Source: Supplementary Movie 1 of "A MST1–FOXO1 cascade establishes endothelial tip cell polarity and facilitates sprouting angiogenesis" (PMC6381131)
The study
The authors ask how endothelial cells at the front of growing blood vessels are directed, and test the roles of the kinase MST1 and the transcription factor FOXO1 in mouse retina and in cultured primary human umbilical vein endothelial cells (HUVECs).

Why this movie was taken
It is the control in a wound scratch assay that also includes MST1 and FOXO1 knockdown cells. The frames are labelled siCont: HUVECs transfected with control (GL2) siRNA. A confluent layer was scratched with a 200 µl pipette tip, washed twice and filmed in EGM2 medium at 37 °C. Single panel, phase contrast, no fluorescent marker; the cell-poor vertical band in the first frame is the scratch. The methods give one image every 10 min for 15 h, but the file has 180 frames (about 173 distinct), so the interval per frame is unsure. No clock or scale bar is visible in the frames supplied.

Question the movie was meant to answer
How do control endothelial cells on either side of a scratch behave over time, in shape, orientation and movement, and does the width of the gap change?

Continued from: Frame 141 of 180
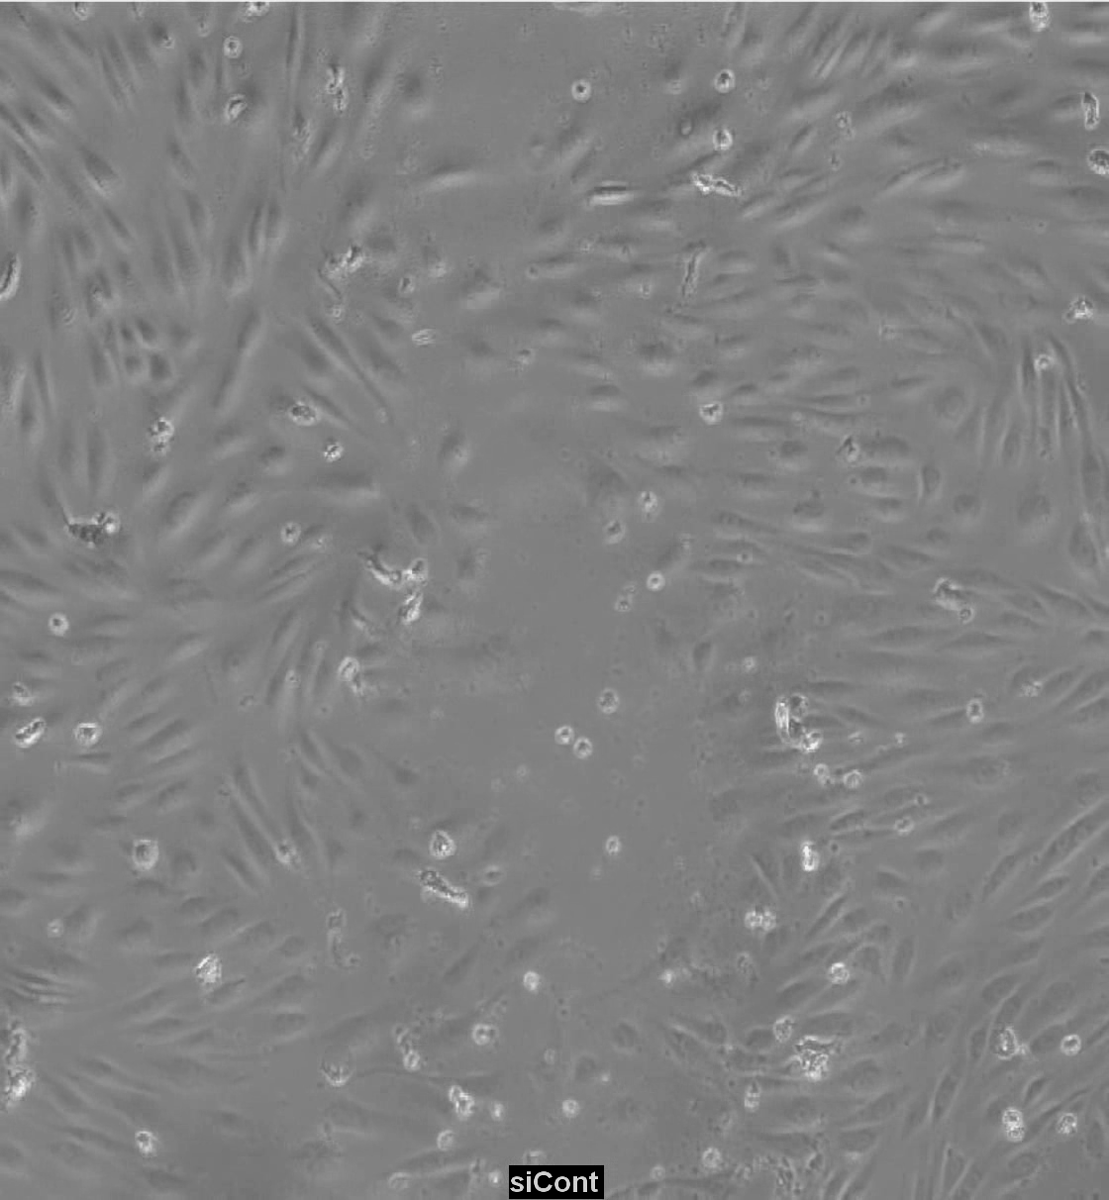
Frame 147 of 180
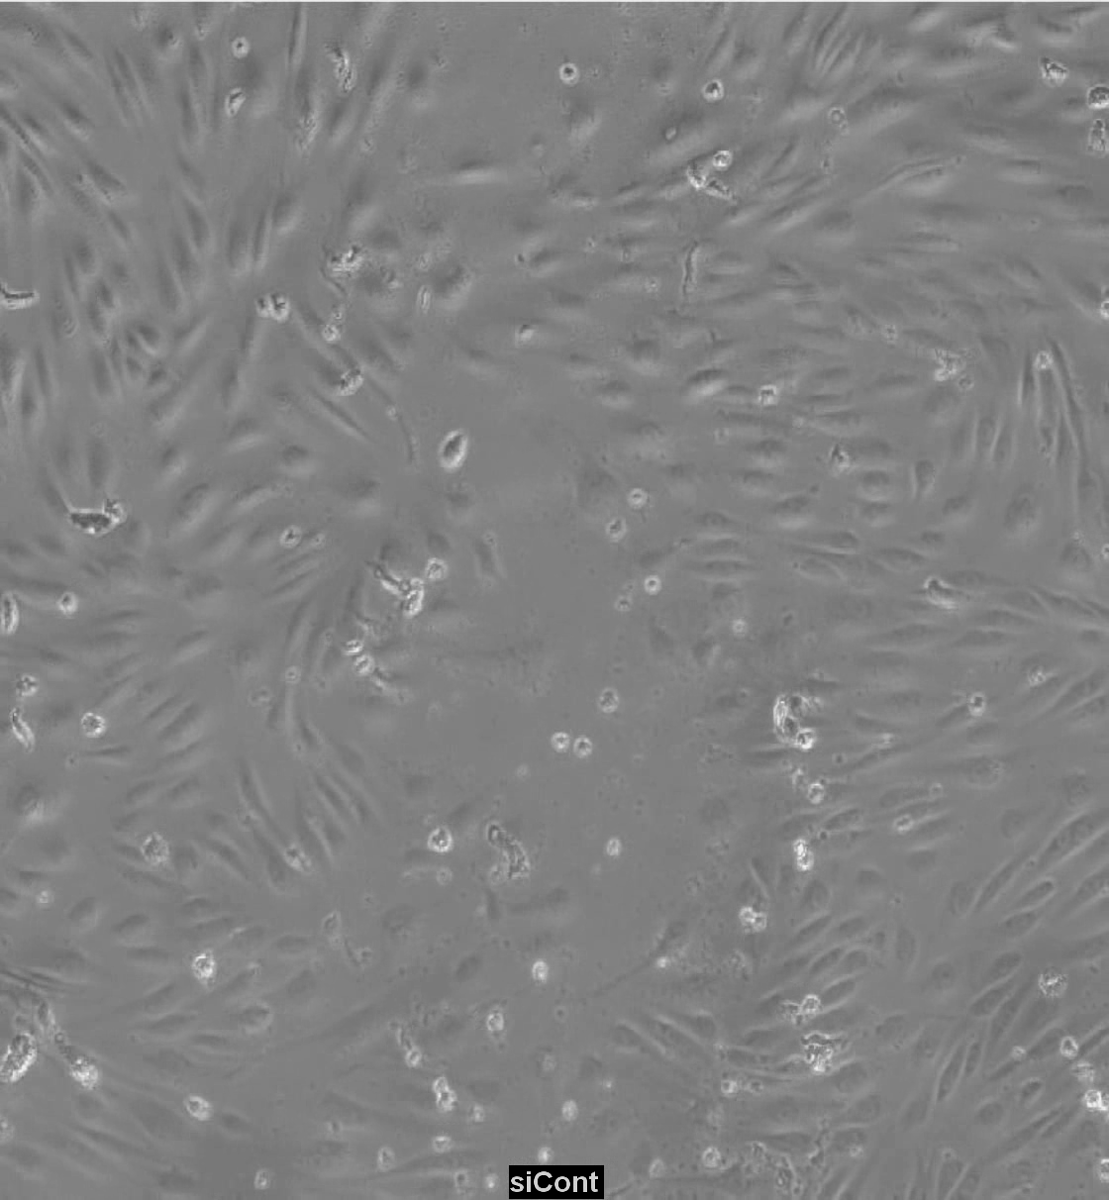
The wound keeps closing slowly while cells at its edge change shape and divide. The narrow, bright cell at the upper front splits within about ten minutes into two bright cells in line, which then draw apart and flatten. So its brightening was mitotic, and it divided almost without rounding. In the gap beside the middle left margin, a flat, dim cell rounds up in place and ends as a compact, phase-bright oval. That fits mitotic entry, as free space relieves contact restraint, but detachment or early death could look the same until daughters appear or the cell re-spreads. Deep on the left, the compact group of four loosens and lengthens, so its crowding was temporary.

At the lower right, long slow behind its debris, a cell now stands out from the edge with a thin process reaching obliquely across the gap. This stretch was therefore delayed, not incapable of responding. The middle and lower gap stays clearly open. Several bodies jump across or away from the left sheet while its cells barely shift, so they do not report migration.

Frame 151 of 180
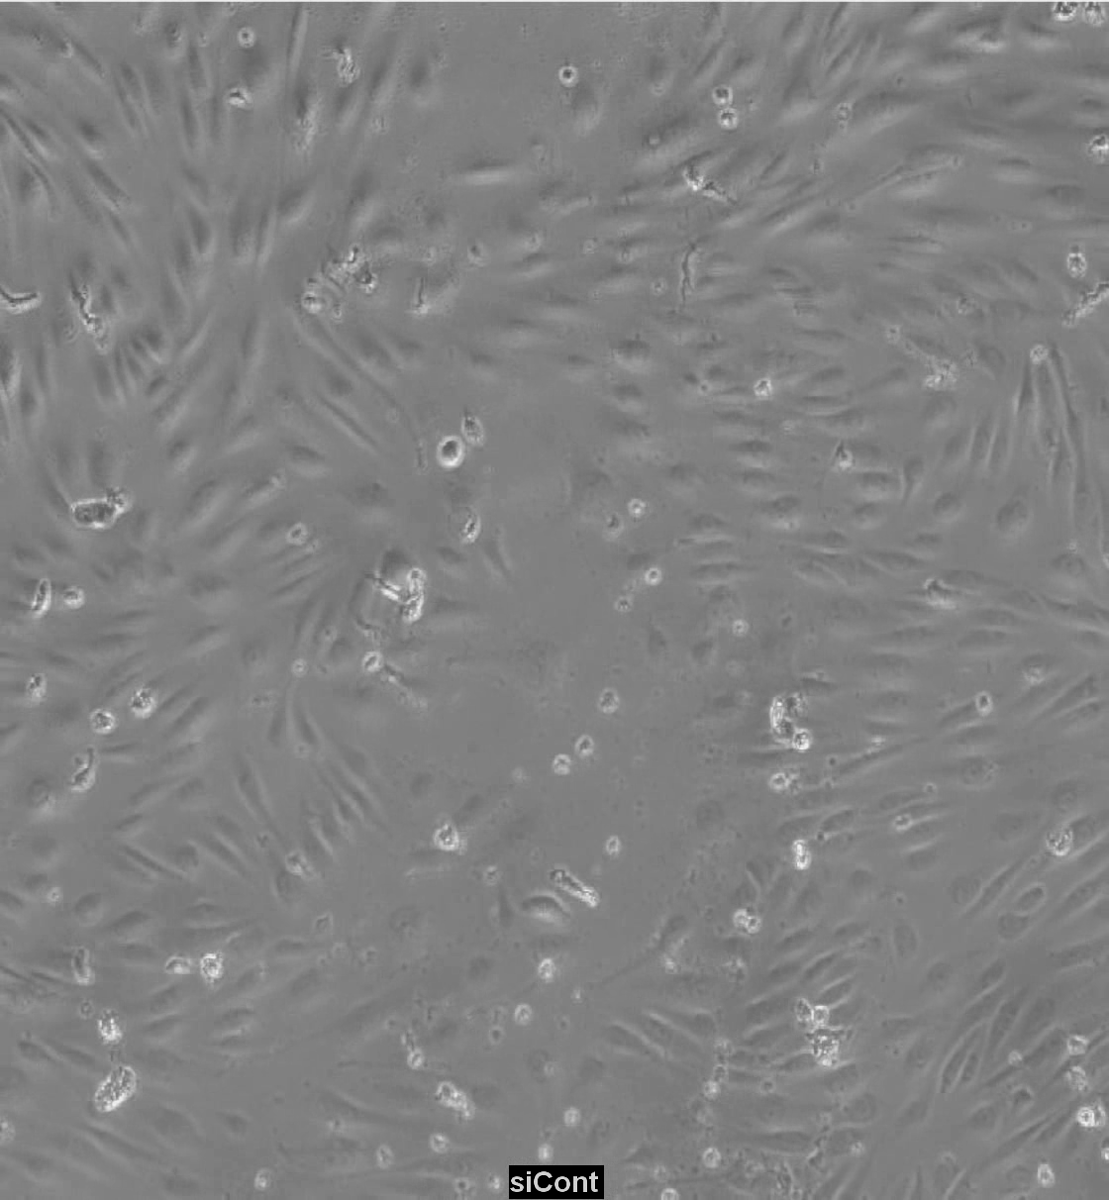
The edge cell that rounded up beside the middle left margin is still round and now looks more nearly spherical, phase-bright with a dark centre. Mitotic cells round this way as cortical actomyosin tightens and osmotic pressure rises, so mitosis remains plausible, but it has neither divided nor re-spread, and a detaching or dying cell is not excluded. The smaller body now beside it is probably not a daughter: a similar body approaches across the left sheet first.

In the lower gap, a previously flat, dim cell becomes more compact and phase-bright as a crumpled strand moves off it. It may be contracting or starting to round, but this is too early to call division.

The sheets themselves advance little in this short interval. The lower right cell keeps its oblique process without clearly moving its body, and the middle and lower gap stays open. Many bodies over the left sheet shift well beyond the cells beneath, again fitting loosely attached debris.

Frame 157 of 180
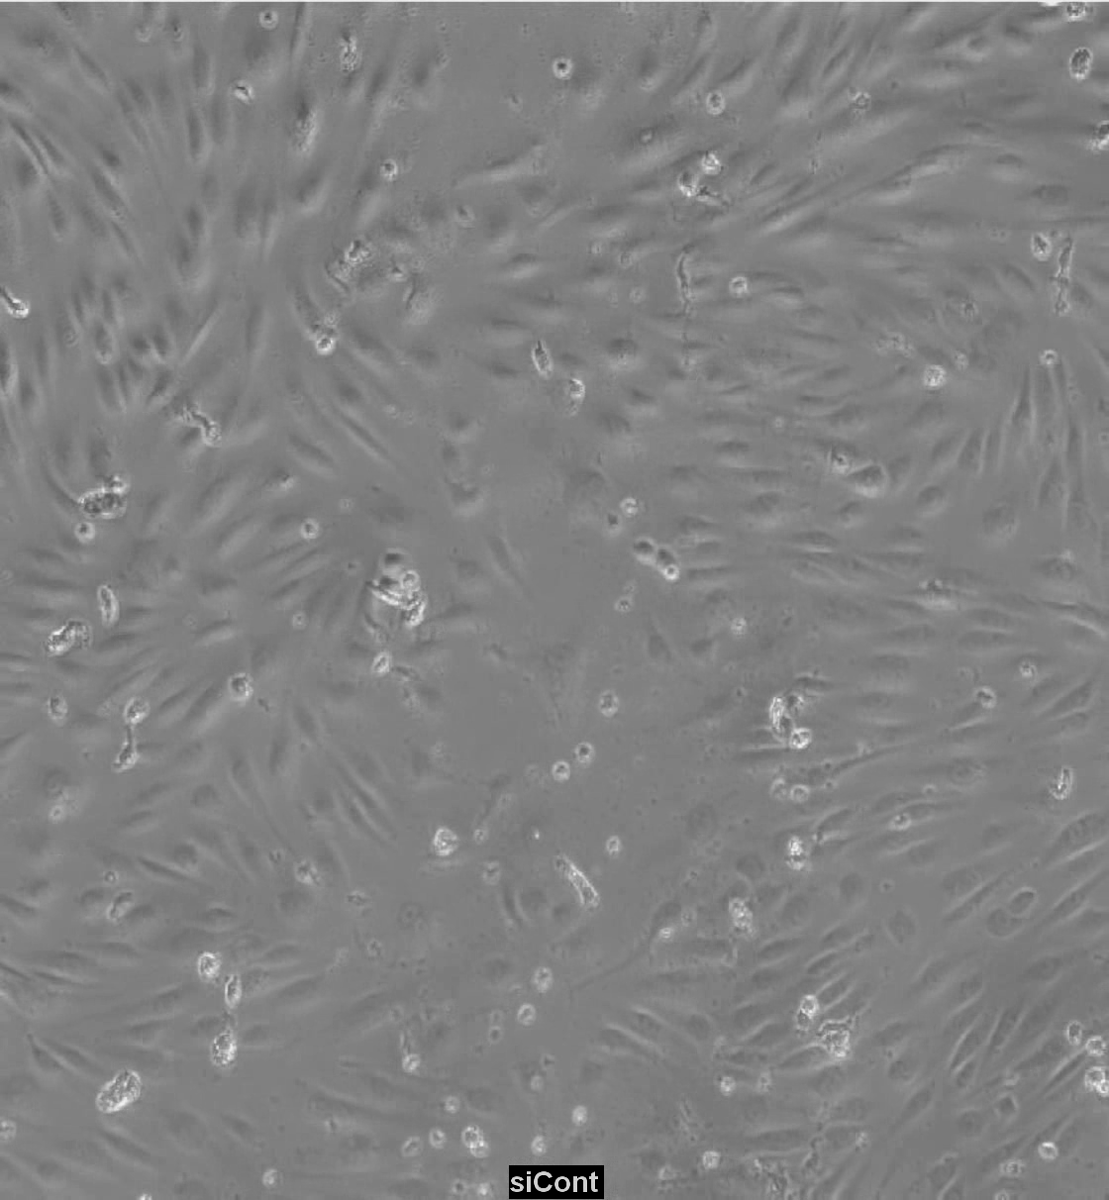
Free space at the edge is now accompanied by cell division as well as migration. The cell that rounded up beside the middle left margin becomes two-lobed, then its bright sphere gives way to two dim, flattening cells at the same place. This is probably cytokinesis and daughter re-adhesion, and makes my earlier alternatives of death or detachment unlikely. The smaller bodies beside it move off, so they were not daughters.

The compact cell in the lower gap rounds further, then splits into two dark, rounded cells side by side; the narrow cell beside them was already there and is not a daughter. So this too is a division. At the middle right front, a cell newly rounds beside a loose body and becomes a dark, two-lobed pair, another division.

With three divisions in and beside the gap within about half an hour, daughters now add cells where the substrate is bare, but too late to explain most of the closure. Uncovered area still shrinks, although patches of the middle and lower gap stay open. The lower right cell keeps its process extended without much body movement.

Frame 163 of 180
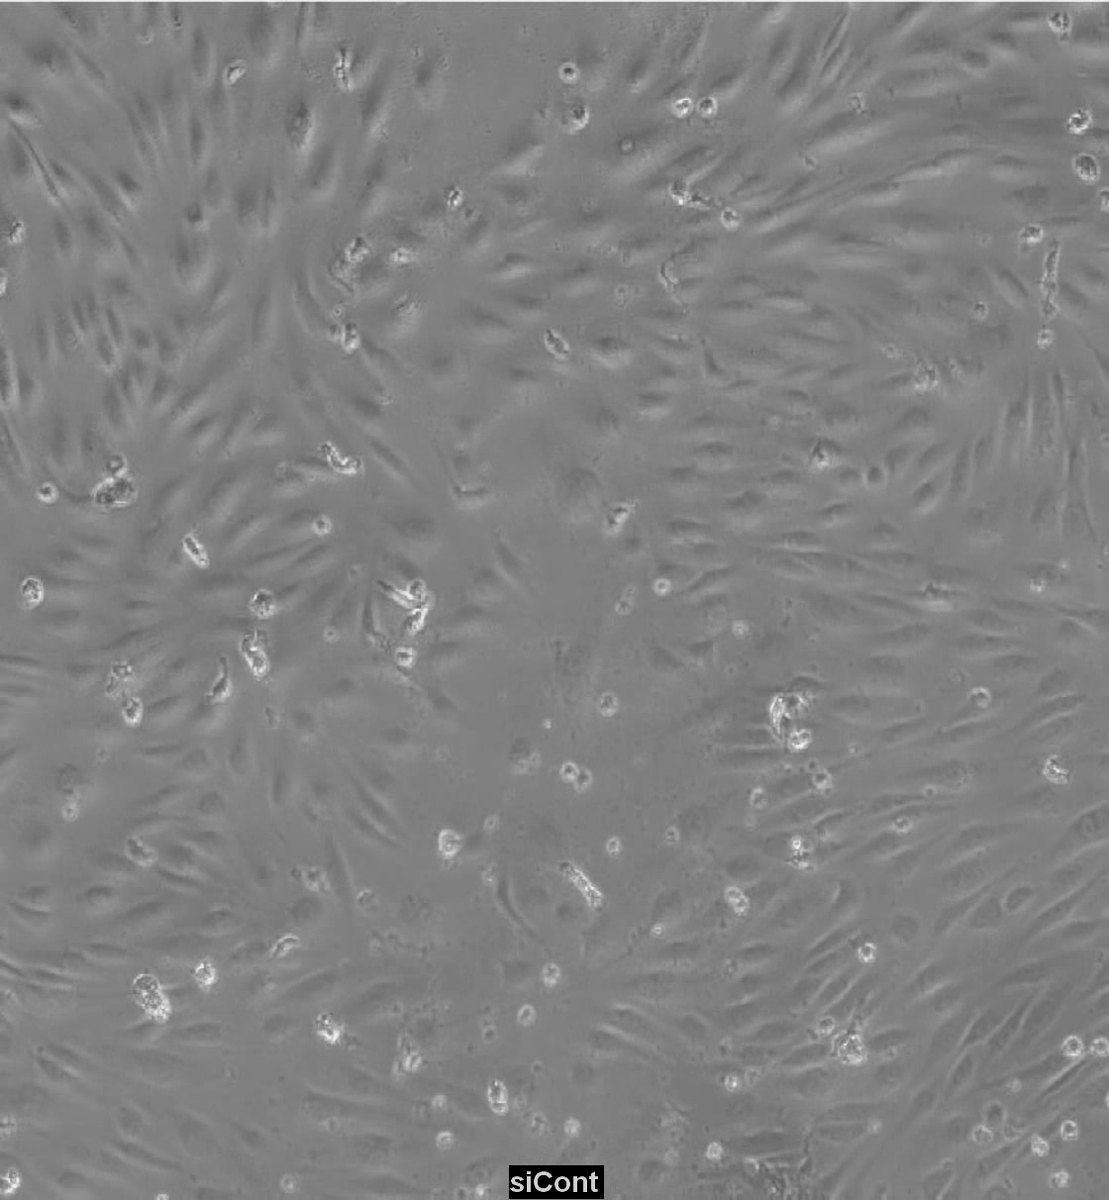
Cell division continues while the wound closes only slowly. The dark pair at the middle right front loses its rounded shape early, and flat or elongated cells lie nearby afterwards; this fits daughters re-spreading, although I cannot trace each one. A few rows behind that front, a plump, rounded cell splits into two small, dark, round cells side by side, another division. Division is therefore not confined to edge cells. Stretching and lowered crowding could favour it farther back, but growth factors in EGM2 could too.

The lower right cell keeps its dark body, and its long oblique process shortens and fades without withdrawing fully, so that protrusion has still not become a clear advance. In the lower gap, the narrow cell beside the two new daughters lengthens into a curved one reaching obliquely across bare substrate, so direction there remains loose; the daughters stay rounded.

Both margins gain little ground, and patches of the middle and lower gap stay open. Bodies over the left sheet jump while the cells beneath hardly shift, again fitting loose debris.

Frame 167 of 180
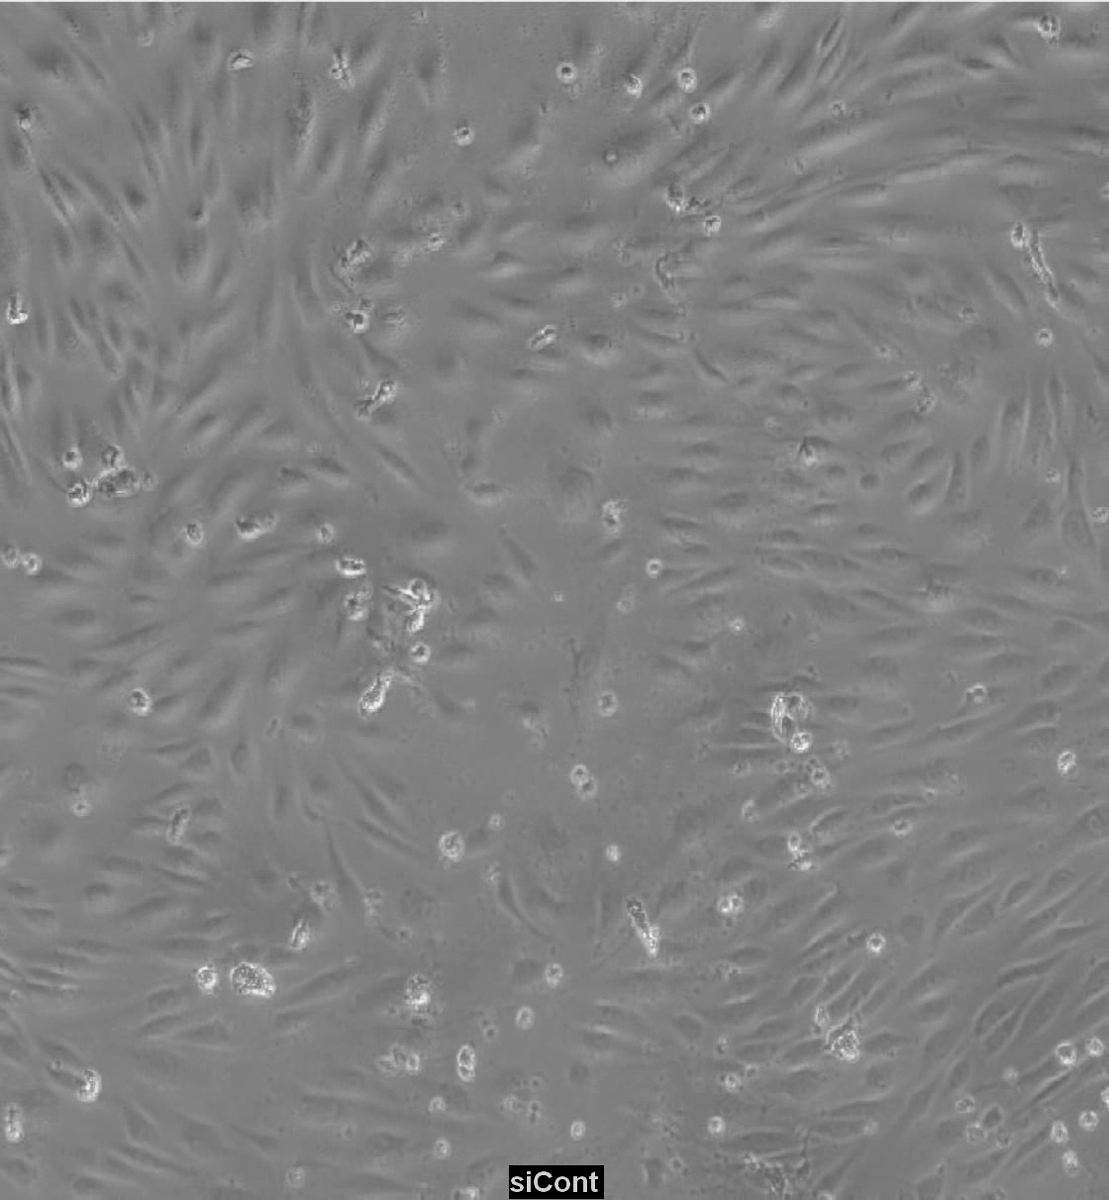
The sheets keep creeping together while edge cells change shape over the remaining bare patches. Cells on the right still drift inward, several rows deep as well as at the front, so the short interval brings a small gain and no pause. At the lower left margin, a cell sharpens toward the gap and draws out a thin tail behind it, as expected when the front protrudes before rear adhesions release. The curved cell in the lower gap also lengthens slightly without clearly moving its body, and one of the new daughters beside it starts to lengthen in turn, re-spreading after division. Near the lower right edge, the thin oblique process is still out but faint, so it protrudes without becoming travel.

Behind the right front, the small dark pair changes differently on its two sides: one daughter stays compact while the other flattens just beside it, as expected when sisters re-adhere at different times. The middle and lower gap keeps only scattered open patches, and jumping bodies over the left sheet again outpace its cells.

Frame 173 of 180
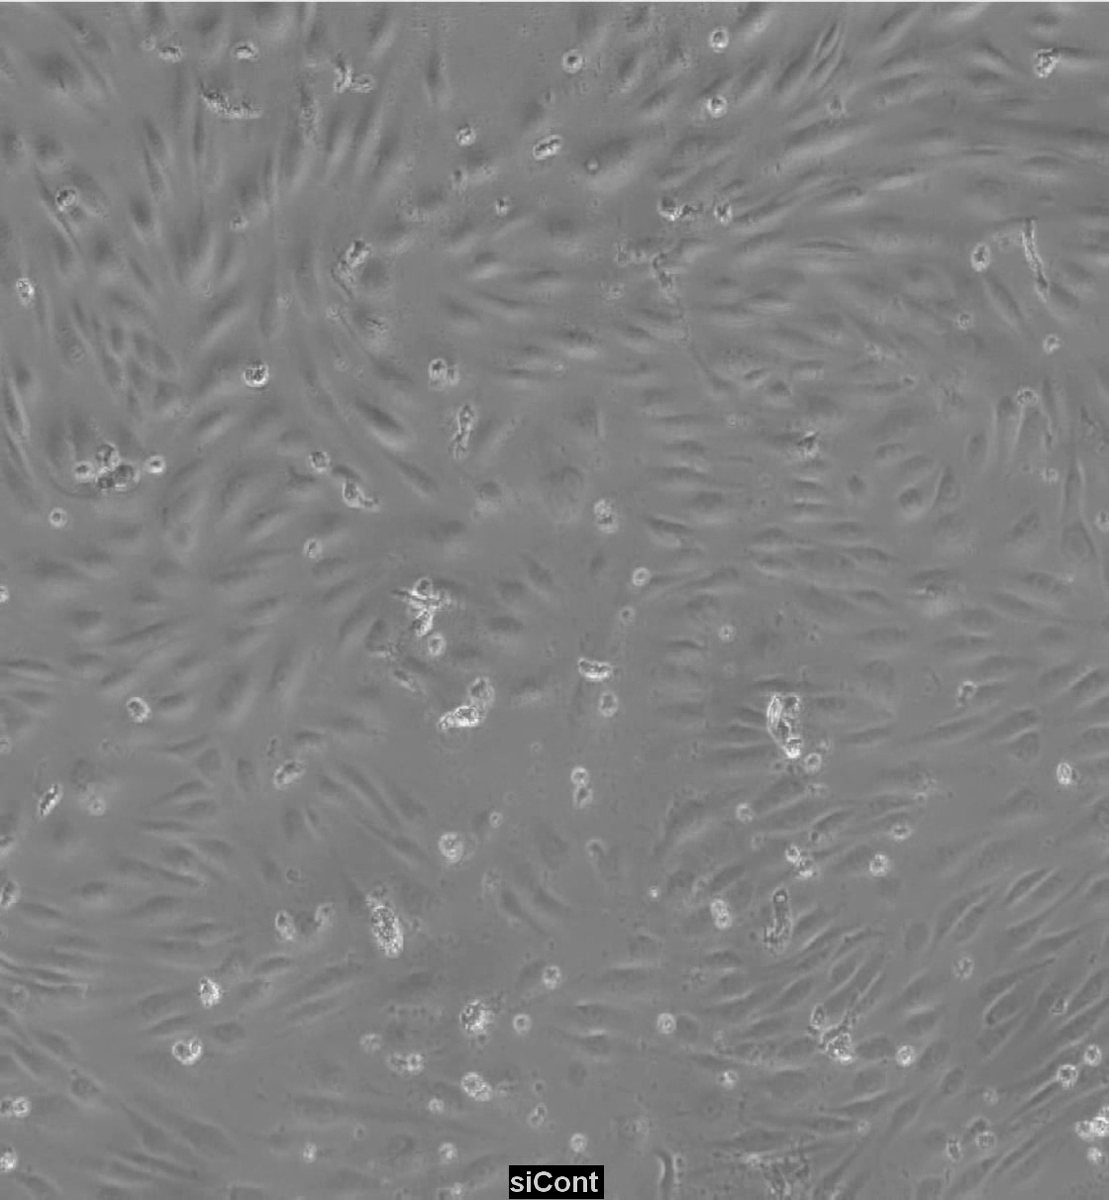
The sheets continue to close as edge cells remodel their shape. The right sheet still moves inward, followers as fast as the front, and cells spread into the middle of the scratch, so the uncovered area shrinks further. The lower-left margin cell loses its thin tail over the interval, leaving only a dim, flatter area beside arriving debris, which suggests that its rear released and the cell re-spread. The curved cell in the lower gap becomes broader and fainter while staying in place, and a new daughter now lies lengthened beside it, so division and re-spreading help to cover this stretch.

The thin oblique process near the lower right edge finally disappears, while the bright strand that had crossed it moves away over the right sheet. The process had been there before the strand arrived, so it probably belonged to the cell and has now retracted.

Opposing cells lie close together in the upper wound, except for a small bare patch at the very top, and the middle and lower gap is reduced to small patches between spread cells. I see no new division that I can follow to daughters.

